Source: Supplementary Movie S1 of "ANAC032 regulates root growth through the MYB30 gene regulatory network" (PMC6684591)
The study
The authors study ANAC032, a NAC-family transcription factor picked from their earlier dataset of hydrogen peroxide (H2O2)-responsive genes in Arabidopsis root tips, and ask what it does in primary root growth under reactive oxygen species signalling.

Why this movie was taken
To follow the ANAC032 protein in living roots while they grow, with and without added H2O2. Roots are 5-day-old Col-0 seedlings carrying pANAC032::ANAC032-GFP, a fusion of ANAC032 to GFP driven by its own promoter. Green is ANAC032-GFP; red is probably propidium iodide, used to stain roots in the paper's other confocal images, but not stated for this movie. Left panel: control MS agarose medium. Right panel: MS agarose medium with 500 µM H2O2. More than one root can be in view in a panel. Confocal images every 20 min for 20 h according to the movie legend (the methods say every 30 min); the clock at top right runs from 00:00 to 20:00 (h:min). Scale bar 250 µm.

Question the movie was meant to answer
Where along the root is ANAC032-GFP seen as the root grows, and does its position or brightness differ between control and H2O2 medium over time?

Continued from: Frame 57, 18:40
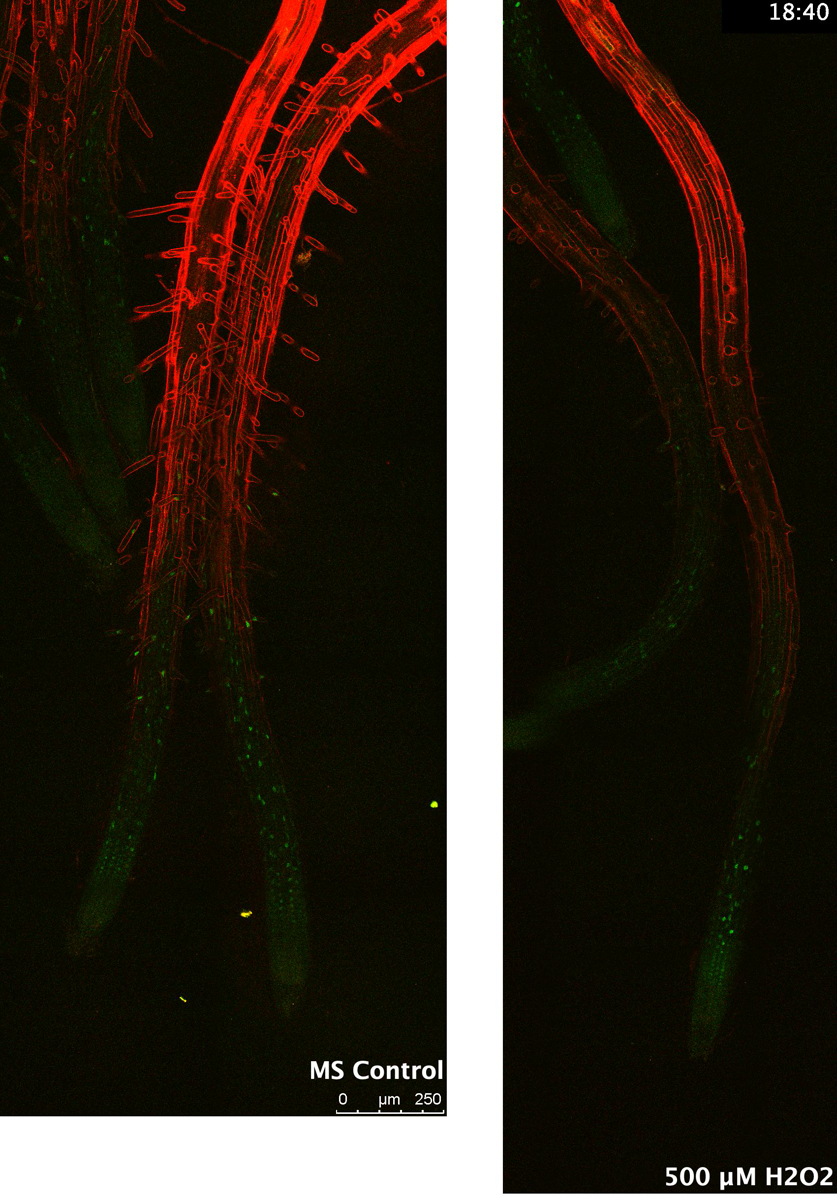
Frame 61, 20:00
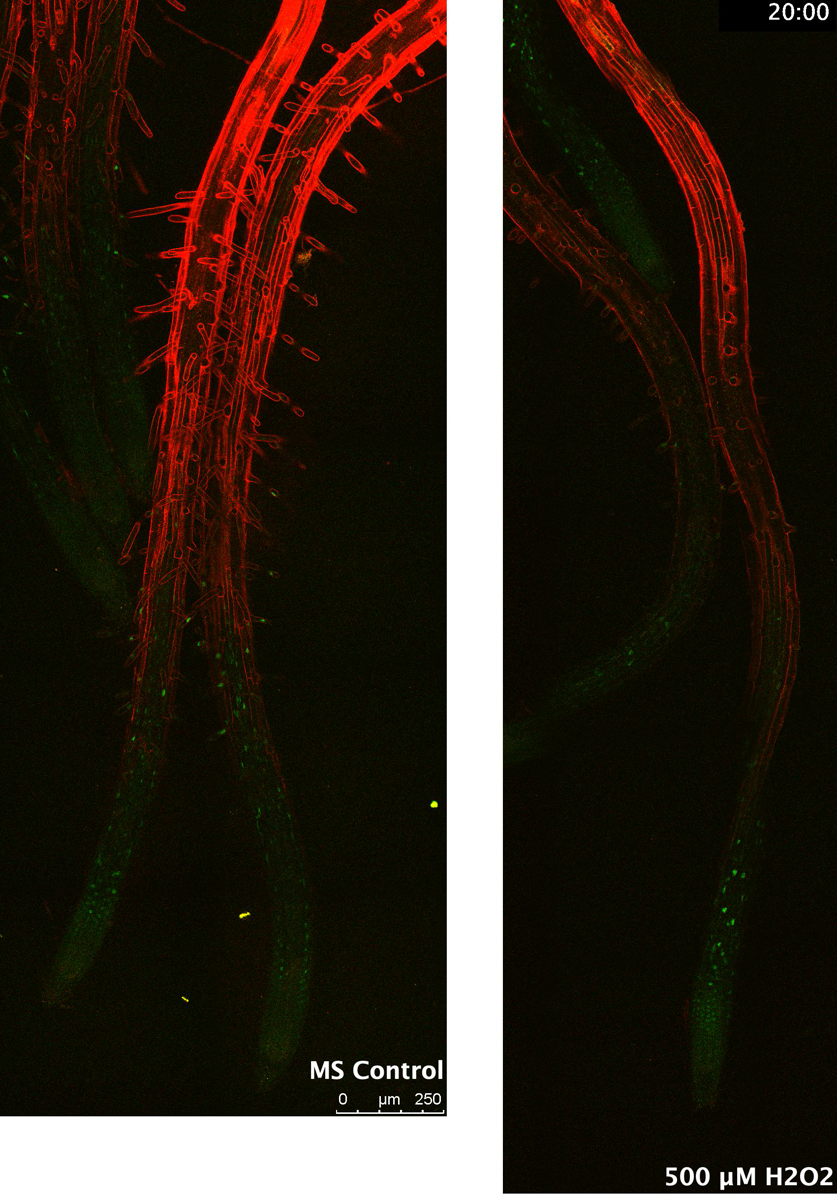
By 20 h, ANAC032-GFP still marks cells leaving the meristem on both media, while its strength fluctuates separately in each root. In the main H2O2 root, bright nuclei lie about 350–550 µm behind the tip, and those trailing farther back have faded. The main control root keeps nuclei about 150–450 µm back. In the right control, the brightest nuclei now trail about 750–1050 µm back, reaching the young hair zone, while those nearer the tip dim within a single interval, 19:00–19:20. Such a sudden loss across many cells fits the bending tip leaving the optical section better than protein turnover.

That control tip turns back across its previous course, so uneven elongation is not specific to H2O2; this favours waving and weakens my chemical-gradient idea. Control hairs stay long, and the main H2O2 root's hair outlines change little, though end-on hairs could lengthen unseen.

In these 80 min, H2O2 roots advance about 115–130 µm, measured controls 130–185 µm. The movie therefore supports an early, brighter signal in one H2O2 root, but not a consistent H2O2 effect on ANAC032 position, level or root growth.

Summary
Arabidopsis roots grow by displacing meristem cells into elongation and then differentiation as the tip advances. ANAC032-GFP is mainly seen in nuclei of cells leaving the meristem and elongating. It fades in most older cells, probably through turnover, dilution or loss of focus. At 00:00 the main H2O2 root had bright nuclei, while the main control had a faint cluster; by 02:40 the right control had distinct nuclei too. Control hairs were clear from 03:20, and by 05:20 the H2O2 domain had moved forward with the tip. From 08:00 to 10:40 control nuclei became clearer, narrowing the contrast. The main H2O2 root brightened abruptly between 11:00 and 11:20, probably mainly because it tilted in the optical section, faded after 14:40 and brightened more gradually from 17:40; the right control rose from about 18:00 and partly dimmed by 19:20. By 20:00 roots on both media carried labelled nuclei. Over 20 h the two measured control tips advanced roughly 1.5 and 2.1 mm, and the main H2O2 tip about 1.6 mm. Hairs formed on both media, with the longest in view on controls.

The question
The movie answers where the protein is, but only partly whether H2O2 changes it. On both media ANAC032-GFP lies in nuclei from roughly 150–300 µm behind the tip through the elongation zone, sometimes into the young hair zone (10:40, 16:00, 20:00). This domain follows the tip. Signal in untreated roots agrees with earlier work in which the ANAC032 promoter was active in unstressed roots [PMC5063858]. The main H2O2 root is brighter and its domain longer at 00:00; at 02:40 its brightest nuclei are roughly twice as bright as the best control nuclei. However, the second H2O2 root lacks comparable nuclei at 05:20, and controls are clearly labelled by 16:00. No consistent shift in position or brightness is visible. Few roots, changing focus and no pre-treatment frame prevent a firm conclusion about level.

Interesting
First, bright spots inside young control hairs, and beside or inside the main H2O2 root's end-on hair outlines (from about 08:00), are probably ANAC032-positive nuclei entering hairs; hair nuclei are known to follow the growing tip [PMC11178823]. Some hair cells may keep or renew the protein as neighbours lose it. Moderately sure. Test with a nuclear marker, wild-type autofluorescence controls, and hair phenotypes in anac032 mutants.

Second, control hairs reached 100–150 µm within about 5–6 h, whereas hairs projecting from the second H2O2 root stayed near 50 µm from 16:00 to 20:00. H2O2 may disturb the local ROS pattern that supports tip growth [PMC12329188]. Low confidence: many right-control hairs also show only 50–90 µm, and the main H2O2 root's hairs are seen end-on, so their length is hidden. Test by measuring hairs in z-stacks across H2O2 doses, with washout.

Third, nuclear signal rises and fades in episodes, out of step between roots. The sudden ones, the 11:20 rise on H2O2 and the 19:20 drop in the right control, coincide with tilting or bending tips and are probably mostly optical. The gradual late rise in the main H2O2 root could be real accumulation. Periodic gene expression near the root tip is known [PMC9161171], but this movie does not show a rhythm. Low confidence. Test with full-depth imaging, a constitutive nuclear reference and a transcriptional reporter.

